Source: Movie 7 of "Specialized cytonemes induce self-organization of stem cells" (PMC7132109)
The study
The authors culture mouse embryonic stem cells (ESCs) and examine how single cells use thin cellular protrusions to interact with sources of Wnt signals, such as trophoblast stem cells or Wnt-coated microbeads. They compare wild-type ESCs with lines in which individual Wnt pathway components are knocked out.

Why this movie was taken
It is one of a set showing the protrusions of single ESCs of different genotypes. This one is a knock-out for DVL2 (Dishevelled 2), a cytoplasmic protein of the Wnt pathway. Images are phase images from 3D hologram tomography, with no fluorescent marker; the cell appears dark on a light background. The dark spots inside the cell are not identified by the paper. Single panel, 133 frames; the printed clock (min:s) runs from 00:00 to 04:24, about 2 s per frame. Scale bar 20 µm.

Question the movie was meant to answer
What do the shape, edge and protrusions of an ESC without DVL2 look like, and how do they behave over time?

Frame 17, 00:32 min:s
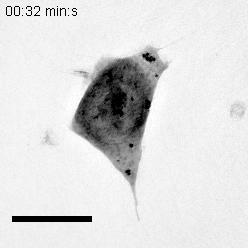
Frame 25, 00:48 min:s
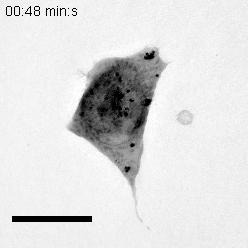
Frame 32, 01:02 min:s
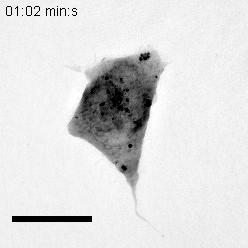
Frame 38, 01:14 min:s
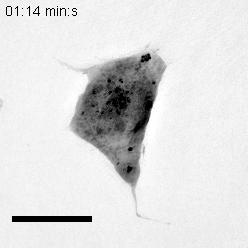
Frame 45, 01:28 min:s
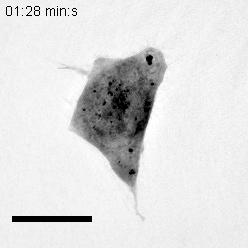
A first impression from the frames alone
The two main protrusion sites seem to take turns: the taper's outer filament is long when the shoulder is small, and the reverse. Seen: the taper carries a long outer filament at about 00:30-01:22, when the shoulder bears only spikes or small flaps. The taper is a short stub at about 01:30-02:20, when the shoulder arm is largest. It is long again at about 02:38-03:08, when the arm has drained, and short again from about 03:14, when the shoulder rebuilds. Only at 04:18-04:24 do both extend together. Inference: the sites may compete for membrane, actin or Rac activity, or be coupled through tension. For an ESC searching for a localised Wnt source, this would mean sampling one direction at a time. Weakness: there are only about two cycles, and the fast losses of the taper filament may be swings out of the imaged depth.

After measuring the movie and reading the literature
Do two cell arms take turns? Weakly
In one stem cell lacking the Wnt-pathway protein DVL2, a thin tail-tip filament was mostly short while the opposite corner bulged out, but with only two exchanges and many exceptions this movie cannot tell taking turns from two slow rhythms that happened to oppose.

Tests that would settle the claim cannot be run here: many longer movies, full volumes, and reporters of tension or Rac. The test that could be run, over the whole movie, missed p<0.05.

Embryonic stem cells reach for local Wnt sources with thin protrusions. If two sites on one cell inhibited each other, the cell would search one direction at a time. The first reader proposed this for a DVL2 knock-out cell with a tapered tail and an opposite shoulder.

The swings are real. The tail filament lengthens from about 20 to 55-59 px (0.25 µm/px) by frames 30-38, shortens to 23 px by frame 64, regrows to 34-48 px at 82-95, falls to 22 px, and partly recovers. The shoulder stays small to frame 48, grows into an arm, thins by frame 87, inflates as a bleb at 92-95, then broadens. Drift and brightness do not explain this.

Taking turns rests on 2 exchanges in 1 cell. In the reader's window, tail length and shoulder area correlate at -0.80 (p 0.009), but that window omits the first 15 frames, when both sites are short. Over the whole movie it is -0.47 (p 0.08), and for reach -0.26 (p 0.23). The sites are alike in 39 of 133 frames by median split, 69 by Otsu on reach, so the claim that both extend only at the end is wrong. Tail loss leads in one exchange, shoulder growth in the other. Part of the first loss is a faint filament swinging and vanishing within two seconds. The lower-left corner also opposes the tail late on.

Some results go against independence. Detrended area and mass reach p 0.017 and 0.046, changes over 16 s are negative, and frames 73-133 alone are negative for area and mass. Of four other cells, 1 partly agrees: LRP6KO tips, -0.60 to -0.78, weaker detrended, with end masses positive. WT and LRP5KO show nothing; βKO gives one negative and one positive pair of six. With one cell per genotype, no genotype effect can be claimed.

I favour two slow rhythms that happened to oppose (about 60%), an inference rather than a demonstrated independence. Coupling remains possible; its cause is untested.

Fig. 4 and Fig. S8, cited with this movie, report number, length and contact time, not timing between sites. The nearest paper opened, PMC5436877, describes antiphase lamellipodia in melanoma cells. What remains new is at most a weak tendency of that kind in one stem cell.

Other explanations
1) Real coupling by membrane tension, Rac or actin competition, or pressure; about 28%. For: negative 16 s changes, nominal detrended significance, partial repeat in 1 of 4 other cells; such coupling is known elsewhere. Against: whole-movie p 0.08-0.23; order differs in the 2 exchanges; both short in frames 1-15; the lower-left corner also opposes the taper late in the movie, so the pairing is not specific; LRP6KO end masses correlate positively. A filament about 9 µm long and a pixel or two wide holds little material beside the shoulder arm (inference).
2) Mainly imaging, the filament leaving the displayed depth or falling below contrast; about 12%. For: detection gaps at 33-34, loss in 2 s at 42-43 after a swing; supplement passages found do not say single slice or projection. Against: the inner taper shortens smoothly from 32 to 23 px over 43-64 with a visible tip, and the second loss is a three-frame retreat.
3) Drift or display artefact: rejected.

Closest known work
Nearest opened: PMC5436877 (passages read), melanoma cells on post arrays with two lamellipodia at opposite ends oscillating out of phase, modelled by Rac/Rho competition and matrix feedback. Same: one site grows as the other retracts. Different: lamellipodia, other cell type, many classified cells, guided substrate. Left as new: at most a tendency of this kind between a filament and a shoulder in 1 ESC.
PMC5305267 (passages read): membrane tension as long-range inhibitor of polarity; recounts new protrusions within tens of seconds of cutting the neck. Candidate mechanism; no ESCs or cytonemes.
PMC4900667 (abstract opening only): neutrophil protrusion raises tension and limits secondary fronts.
PMC4805541 (abstract opening only): competing neurites, actin waves.
PMC8449058 (passages read): the group's cytoneme protocol, 10 min interval; no site-to-site timing found.
PMC8177892 (not opened): same group, Wnt3a recruitment and division.
No paper found on alternation of ESC cytonemes in 7 searches.

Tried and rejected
Simple thresholding of the taper fails on the faint filament (taper-area rho ran from -0.32 to +0.11 with threshold), so line-filter tracing replaced it. Drift, background steps and repeated frames do not explain it. Lags: mass most negative broadly at -5 to -10 frames, no sharp peak. Cell area including the shoulder tracks the taper negatively (-0.44, p 0.12); area outside the shoulder does not in level (0.02), weakly in change (-0.27). A first LRP6KO trace gave rho -0.81, none of 2,000 surrogates as low; a second trace was weaker after detrending. WT and LRP5KO first measures: length +0.13 and -0.21, not significant. sm01-03 were not opened (confocal ESC-TSC pairs; bead contact).

